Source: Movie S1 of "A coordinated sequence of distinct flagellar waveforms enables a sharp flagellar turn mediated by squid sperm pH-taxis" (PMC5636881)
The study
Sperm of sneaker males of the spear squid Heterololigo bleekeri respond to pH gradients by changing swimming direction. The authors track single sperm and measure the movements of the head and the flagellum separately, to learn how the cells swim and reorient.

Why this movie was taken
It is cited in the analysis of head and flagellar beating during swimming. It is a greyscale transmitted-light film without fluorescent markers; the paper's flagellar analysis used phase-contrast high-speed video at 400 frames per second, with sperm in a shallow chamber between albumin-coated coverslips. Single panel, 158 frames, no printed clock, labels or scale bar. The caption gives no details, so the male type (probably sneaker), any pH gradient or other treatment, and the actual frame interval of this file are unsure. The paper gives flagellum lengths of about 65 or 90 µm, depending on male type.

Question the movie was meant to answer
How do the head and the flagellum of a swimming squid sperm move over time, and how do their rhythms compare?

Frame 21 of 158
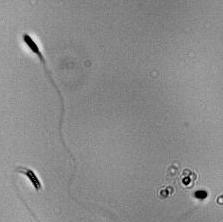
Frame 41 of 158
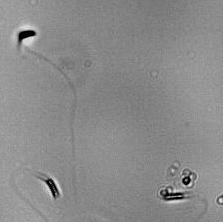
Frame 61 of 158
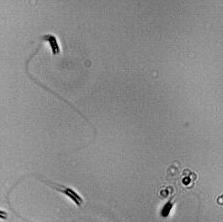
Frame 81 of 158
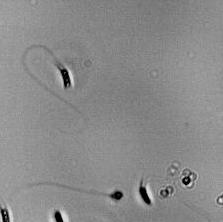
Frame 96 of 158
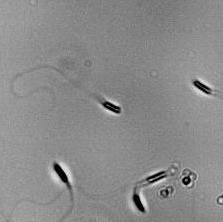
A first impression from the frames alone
Sharp turning follows the same ordered series of flagellar shapes in separate cells. Seen: in two cells steady swimming gives way to a head flip or foreshortening, then a neck folded to one side, a hairpin, a U-bend that moves tailward, and escape nearly antiparallel to the old flagellum. The neighbour begins already folded and then opens its loop and advances. The cells do this at different times, so no common mechanical disturbance is needed. Inference: the turn may be a programmed sequence of waveforms, in which one large basal bend is made and then passed down the shaft to bring head and flagellum back in line, rather than simply a more asymmetric ordinary beat.

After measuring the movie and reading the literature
Squid sperm turn by repeated neck bends
Squid sperm make a sharp turn by folding the tail at its base and sending that fold down the tail several times in a row, which is what the paper that supplied the movie reports.

What this movie cannot test comes first: it carries no pH gradient, calcium signal or untreated control, so a 'programmed' turn is untested here. The complete series from straight run to turn to escape is seen in 1 of 4 counted turning cells.

A squid sperm that turns sharply bends its tail hard at the neck, the head swings to a new heading, and the bend then runs down the tail. The first reader saw the shapes correctly, but the measurements change the story. In the upper cell a neck bend is held in frames 39-46 and travels in 48-51; a second is held in 52-56 and travels in 57-62; later ones are visible but traced badly. In the lower-left cell bends start near frames 107, 113, 124, 136, 143 and 148, and travel outward. The neighbour, already turning at frame 1, makes a new bend about every nine frames. So in 3 of 4 cells the turn is a train of bends and not one bend handed down. The fourth, at upper right, turns in steps in the opposite image sense, but its faint tail could not be traced reliably.

The upper cell's head rotates about 225 degrees and then swings back. The lower-left cell rotates about 240 degrees, but is still looped when the movie ends, so the claimed escape is not seen there. Different timing and opposite senses speak against one shared push. The short head at frames 25-28 and 48-51 may simply be rolling, which was not tested.

The supplement states a reduction from 400 to 80 fps. At the inferred 12.5 ms per frame the cycles run near 8-13 Hz, close to but partly below the plotted turn rate. My holds, about 50-100 ms in several cycles, are longer than the paper's 39.5 ms mean. Straight-run beats lie near the sampling limit and cannot be read here.

All of this is the paper's main result. Its title and text describe repeated bent-cane formation and asymmetric propagation until an overshoot. Figure 3A has the kymograph, Figure S3 the curvature and head angle through a turn, and Figure S4 many turns with one sequence and varied duration. The repeat number is not fixed.

One leftover idea, that the neck hold shortens from cycle to cycle, was tested and not supported: at most one cell in four shows it clearly, one is flat, and the published kymograph looks roughly constant. Nothing new remains.

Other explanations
(1) One large basal bend made once and passed down (the reader's version): for, a single loop does stay and open at the end in A and C; against, at least 2 well-traced bends in A, 5-6 in B and 4 in C. The reader's stages are snapshots of different cycles. Probability 0.03.
(2) A smooth rise in mean curvature of the ordinary beat: for, curvature stays one-signed over the turn and Fig. S5 shows a sustained shear offset; in C the held bend creeps slowly (6 to 12 px in frames 7-12) rather than standing still; against, the hold and release is clear in A (39-46) and B (113-118). As the full account 0.05; as an envelope over the cycles it is compatible.
(3) Collision or shared mechanical disturbance: against, different times, opposite image sense in F, A in open field. Hydrodynamic effects of neighbours were not tested. Probability 0.03.
(4) Aliasing at 80 fps: serious for straight-run and overshoot beats (about 35-39 Hz against a 40 Hz limit), not for turn cycles, which span 5-11 frames. Probability 0.03 for the turn.
(5) Rolling or out-of-plane tilt explains the short head at frames 25-28 and 48-51 in A (0.6, not tested), so 'head flip' is not shown to be a required step.

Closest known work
PMC5636881 (source, opened in full) is the nearest: same cells and phenomenon. It differs from the first reader's version in that the bend is repeated and an overshoot ends the turn. Nothing is left as new. PMC10061002 (Ciona calaxin, passages opened): at high calcium a large principal bend forms first and an asymmetric wave propagates; with repaglinide the bend stays and does not travel; demembranated ascidian sperm, no repeated steering cycle. PMC8404977 (squid sperm plasticity, opened for 'turn' and 'swarm'): only a passage on mating behaviour came back. PMC5680276 (human sperm steering), PMC7093112 and PMC8431315 (sea urchin chemotaxis): search openings only. Brown-alga U-turns are cited in the source Discussion, not opened.

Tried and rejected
Shortening of the neck hold over cycles: tested on A, B, C and F, not supported. Greedy ridge traces circled the halo. A first 'B' track and kymograph had locked on to the upper-right cell F; found from the coordinates and redone (25 corrected by 31). Separate tracks of F failed through a wrong start point. F kymograph: several traces jump to another cell, so not used as evidence. My ridge-share quality score stayed high (0.8-0.9) on some plainly wrong A traces, so overlays, not the score, decided. Head-axis spectra were weak and mixed, not used. The drift estimate has an outlier at frame 80 as a cell crossed the patch. Cell E not counted.

